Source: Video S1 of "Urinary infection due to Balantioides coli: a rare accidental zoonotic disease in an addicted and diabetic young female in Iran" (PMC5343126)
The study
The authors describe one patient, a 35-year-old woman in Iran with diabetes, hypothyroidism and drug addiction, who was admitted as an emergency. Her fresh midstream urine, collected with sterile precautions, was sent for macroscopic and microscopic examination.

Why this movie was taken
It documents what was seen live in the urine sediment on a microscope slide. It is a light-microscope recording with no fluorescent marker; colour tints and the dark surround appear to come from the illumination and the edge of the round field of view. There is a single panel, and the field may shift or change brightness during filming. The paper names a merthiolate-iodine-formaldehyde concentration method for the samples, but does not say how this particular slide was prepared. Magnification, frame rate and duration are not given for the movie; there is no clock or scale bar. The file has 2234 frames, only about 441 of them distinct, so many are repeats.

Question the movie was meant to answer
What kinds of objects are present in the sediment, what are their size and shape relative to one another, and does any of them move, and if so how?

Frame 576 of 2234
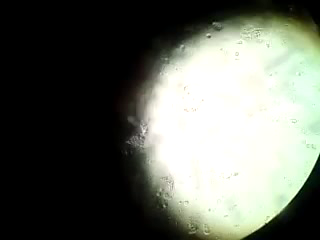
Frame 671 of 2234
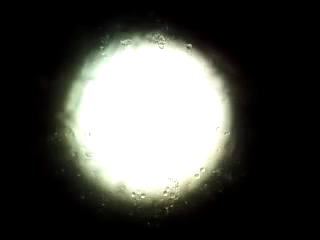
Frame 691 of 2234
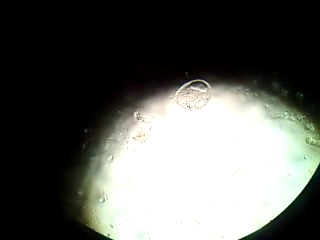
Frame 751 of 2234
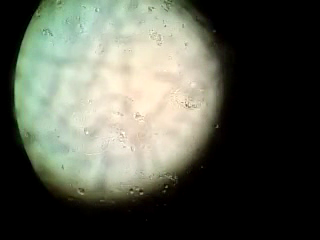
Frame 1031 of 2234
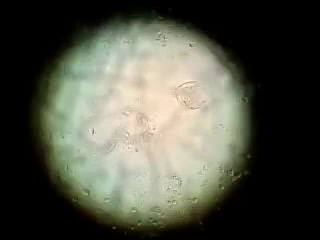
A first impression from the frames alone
A closed clear compartment shrinks and vanishes while the cell hardly turns. Seen: a sharp-edged compartment of about an eighth of the cell's profile is steady, then shrinks from about frame 845, is a remnant at 861 and is gone by 865. It vanishes against the margin while the granule band stays in place. Known: contractile vacuoles swell and then expel water, and a macronucleus does not vanish. Inference: one contractile vacuole discharge, which would be physiological evidence of a living protozoan rather than a shed epithelial cell. Because many frames repeat, the collapse is sampled by only a few distinct images.

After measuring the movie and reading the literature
Clear chamber in urine ciliate shrinks and vanishes
In the one ciliate filmed in a patient's urine, a clear sharp-edged chamber shrinks and vanishes once while nearby granules stay put, most likely a contractile vacuole emptying, and the paper's still picture labels a very similar chamber the macronucleus.

Not testable here: whether the event repeats, how long it takes, and whether osmolarity governs it. The paper has one movie, and I count one event in one cell.

The filmed cell carries a clear, sharply outlined chamber near the end away from its bristles, recognisable in many frames from 13 to 857. Its traced area is 128-153 px² in 797-837, then about 129, 125, 103, 103, 84 and at most 70-73 in 841-861. The same tracer finds a mostly closed dark rim in 8 of 8 frames 833-861 and in 0 of 8 frames 865-893, where its score matches plain cytoplasm. Four of five frames 897-913 again give small loops, but with rough interiors where granules lie, so I do not count them as the chamber.

Focus and tilt are the serious rivals. Granule-band focus is lowest at 861-865, which speaks against my reading. Focus over the chamber itself is unchanged from 849 to 873, and equally soft frames 829-833 show the chamber full size. A granule stays on the same pixel in 9 of 9 frames 853-885. Before 853 tracking is unsteady, leaving only a template match with 0-1 px shift, and the outline is slightly wider at 861-873, so a slight tilt remains possible. I found no convincing return by frame 2233, by eye; the automatic detector is weak evidence.

What is seen is shrinkage and loss. That it is a contractile vacuole expelling water is the best inference, about 85%, and ordinary for a ciliate. A food vacuole being voided is not excluded.

The wider interest lies in the source paper. Its text has no contractile vacuole, and Fig. 1 labels a chamber of similar place, size and rim 'macronucleus'. If it is the same structure the label is wrong, but the still may show another individual. Fig. 1 also shows sparse stiff rear bristles, an anterior fan and a bare margin, suggesting a Euplotes-like free-living ciliate; compare Euplotes curdsi. This is inferred from one still, and repeated positive samples weigh against simple contamination. The vacuole does not settle it, since urinary B. coli is reported with contractile vacuoles.

Nearest known work is the source itself, then Colpoda in urine. New is one filmed collapse and the doubt it puts on one label. A nuclear stain, 18S sequencing and a longer clocked recording would decide.

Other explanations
1. Defocus, about 4%: granule-band focus is lowest at 861-865, but focus over the compartment is unchanged and equally soft frames 829-833 show it.
2. Roll or tilt, about 5%: granules fixed 853-885; slight outline widening at 861-873 leaves a small tilt open. No convincing reappearance in later orientations was found by eye, which is weaker than a measurement.
3. Food vacuole voided at the cell anus, about 5%: contents look empty and no particle was seen leaving; not separable without a second cycle.
4. A true macronucleus, below 1% for the filmed chamber: nuclei do not shrink away within a clip (established knowledge).
5. Codec or splice artefact, below 1%: graded intermediate sizes.

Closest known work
Nearest: PMC5343126 (opened), the source: same kind of cell, similar chamber labelled macronucleus, no discharge reported. Left as new: one filmed collapse of such a chamber, and the doubt it casts on that label.
PMC8229052 (opened, passages): free-living Colpoda in human urine with a posterior contractile vacuole; contamination discussed; no mention of this case or Euplotes.
PMC7254769 (opened, passages): urinary B. coli with 'several contractile vacuoles' on stain; no discharge in passages read.
PMC10350665 (opened, passages): review lists this case as no. 7; names Paramecium as look-alike, not Euplotes.
PMC5102374 (opened, passages): Euplotes curdsi, 45-65 µm, caudal cirri, rear vacuole prominent in stressed cells.
PMC4070682 (opened, passages): vacuole pulsation and osmolarity in Colpoda.
PMC2570149 could not be opened. No reinterpretation of this case found in ten searches of open titles and abstracts.

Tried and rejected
Ring detector as independent proof: insensitive before 780 and some later false hits. Left granule pair as rotation gauge: tracker hops. Traced cell outline as a tilt gauge: noisy, 430-651 px². Small closed loops at 897-913: judged granule rings by rough interior and by eye. Refill after 865: not convincingly seen. Speed in seconds: no clock.

